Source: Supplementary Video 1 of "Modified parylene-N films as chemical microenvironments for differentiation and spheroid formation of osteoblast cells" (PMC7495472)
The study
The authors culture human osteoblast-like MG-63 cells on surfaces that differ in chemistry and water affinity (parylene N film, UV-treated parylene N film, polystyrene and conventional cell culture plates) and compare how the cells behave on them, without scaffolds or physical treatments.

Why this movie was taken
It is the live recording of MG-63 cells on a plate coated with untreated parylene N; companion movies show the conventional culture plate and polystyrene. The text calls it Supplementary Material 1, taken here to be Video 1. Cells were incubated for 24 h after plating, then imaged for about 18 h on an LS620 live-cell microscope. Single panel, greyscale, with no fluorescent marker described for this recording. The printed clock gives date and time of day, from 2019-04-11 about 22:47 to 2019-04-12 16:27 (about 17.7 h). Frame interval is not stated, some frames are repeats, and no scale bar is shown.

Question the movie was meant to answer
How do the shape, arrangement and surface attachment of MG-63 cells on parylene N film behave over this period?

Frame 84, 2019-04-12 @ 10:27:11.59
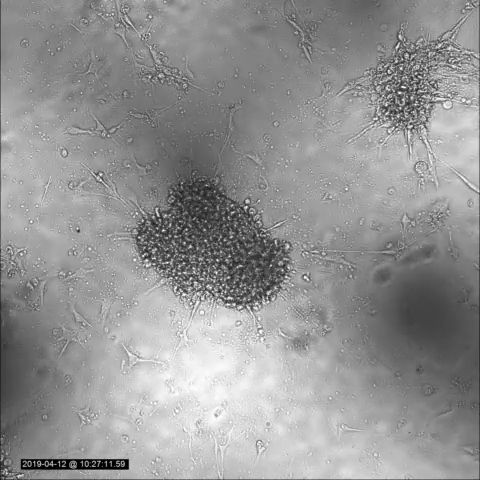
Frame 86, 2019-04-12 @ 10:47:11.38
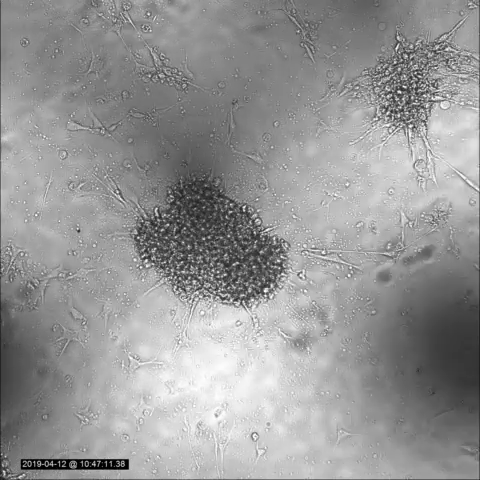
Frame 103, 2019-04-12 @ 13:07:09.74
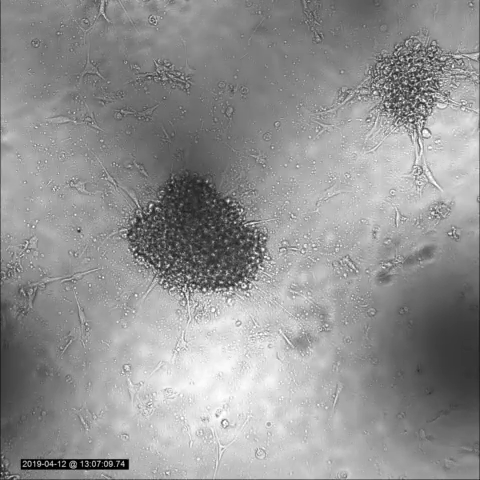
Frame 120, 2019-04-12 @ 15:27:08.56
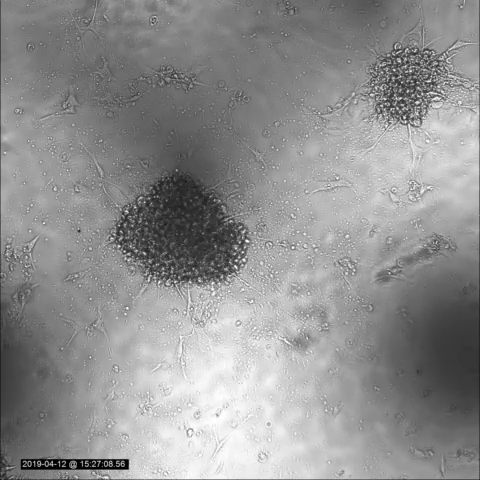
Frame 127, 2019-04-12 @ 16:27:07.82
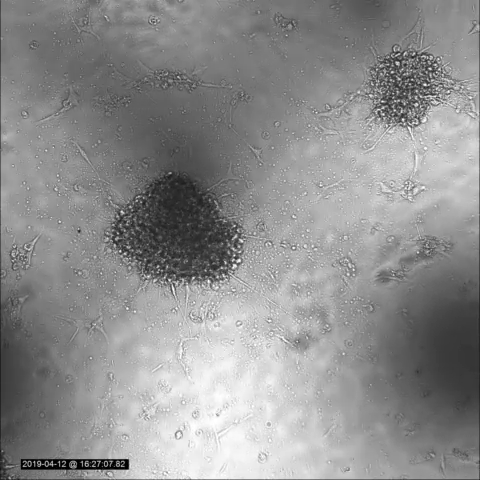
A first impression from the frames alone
The compacted aggregate switches from shrinking to travelling leftward as one body. Seen: until about 11:27 only the right and lower borders retreat while the left border stays put. After that the left border advances toward the small dark speck on the film beside it. In the last hour both sides shift left with width almost unchanged. The speck and neighbouring spread cells do not drift along, so this is not stage drift. Known: cell clusters can move when traction at their edge is uneven, including on uniform substrates. Inference: processes kept on the left and upper left pull harder than weakly held ones on the right, so an aggregate formed by losing adhesion still gains net directed motion. The background describes shape and attachment, not collective movement.

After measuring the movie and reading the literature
Shrinking cell clump slides after its still side frees
In one of the two cell clumps in this movie, the left side stays still while the right side shrinks in, then starts moving left at the moment the picture itself jumps, after which the clump slides left by about a fifth of its width.

The cause of this movement cannot be settled here: nothing was cut, no force was measured, and only one of two clumps clearly travels. The movement itself is real.

On parylene N, MG-63 cells draw together from a connected sheet into a dense clump. From 8 to 12.7 h its left border stays near 136 px while the right border retreats. The left border then advances to 114 px by 17.3 h, and from 16 to 17 h both borders move 6 px left with width unchanged at 128 px. Internal texture agrees: by the end the left and right quarters move at 4.6 and 5.4 px/h. Attached cells and film on four sides do not move, and the tracker recovers a known artificial shift.

Three measurements change the first reading. First, the left interior is still in 8 of 8 intervals up to 11.0 h and moves left in the following 20 of 20, so it begins at 10:07, about 80 minutes before the border advance. Second, in that same interval the whole picture jumps 3.9 px to the right, and at 10:47 an out-of-focus object jumps too. A disturbance may have freed the left side. Third, the body as a whole did not start moving then: its middle was already going left at about 5 px/h because it shrank from one side, and later moves at 5-7 px/h. What ends is the shortening and the stillness of the left side.

The likeliest account is contraction against a held left margin that later begins to move, with leftward anchorage carrying the body. A right-hand strand is left behind at about 11-12 h and one left process keeps its far end roughly in place. Against a simple stronger pull on the left, that process is curved, and processes remain on several sides. Rounding-up and sliding of a loose clump remain possible. The second clump also drifts left late, but 4-5 times more slowly, and earlier it moved the other way.

The two control movies contain no clumps, so repetition is untestable. The paper says spheroid cores "were moving on the surface"; its Fig. 3a ends at 9 h, before the left side moves. Supplementary images could not be displayed. The nearest other paper opened describes cell-microgel spheroids translated by substrate-attached cells. What is left as new is a measured pinned-then-moving sequence in one clump, of modest interest.

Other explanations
1. Mechanical disturbance frees the left margin, after which contraction carries on. About 25% as the trigger. For: the picture jumps 3.9 px at 10:07, the exact interval of onset; 40 min later, at 10:47, the out-of-focus dark object jumps from (422,314) to at least (469,359), the edge of the search window. Against: one coincidence only; motion then persists over 6 h; the border itself waits until after 11:27. What caused the picture jump is unknown.

2. Rounding-up under tissue surface tension with residual pinning. About 15%. For: lobes merge and the body darkens. Against: late strain is near zero while the body moves about 5 px/h, top and bottom alike (-5.1, -5.2).

3. Flow, tilt or passive sliding of a loosely held body. About 10%. For: the second aggregate drifts left after 13 h, and its late velocity correlates weakly with the main one (r = 0.33, 14 points); attached neighbours cannot exclude flow on a loose body. Against: it is 4-5 times slower and moved the opposite way earlier.

4. Stage drift or splice as the whole cause. Under 1%: the one jump is rightward and static neighbours stay put.

5. Rolling rather than sliding cannot be excluded in one focal plane.

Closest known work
PMC7495472 (source, opened): says spheroid cores move on the surface. Left as new: measured pinned and translating phases in one aggregate.

PMC13248798 (nearest other paper, opened in passages): cell-microgel spheroids on a substrate of lower affinity; substrate-attached cells drive translation and rotation, and propulsion wanes as fewer cells touch the substrate. Same: whole-aggregate translation. Differs: microgels, fibroblasts, no pinned-then-moving sequence seen in the passages read.

PMC8786814 (opened in passages): theory; clusters can contract with both edges moving the same way when traction is asymmetric, but have no net motion on a uniform substrate.

PMC3422298 (opened in passages): single-cell migration feeding aggregation on substrates of different adhesivity.

PMC5340403 (opened, searched terms gave no match). PMC4046657 (abstract opening only): MSC spheroids self-assembled on chitosan.

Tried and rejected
Two texture-threshold segmentations leaked into processes and background and were not used for borders. The interior masks in checks come from the second of these, eroded; the strict-zone repeat without it agrees. The speck tracker and long-interval templates lost lock and were replaced by frame-to-frame registration of background patches. My earlier wording that the change is wholly gradual was dropped: the left zone starts abruptly. Stage drift as the cause, and onset of whole-body motion at 11:27, were rejected. Process counting by side was not done. No scale conversion, as the movie shows no scale bar.

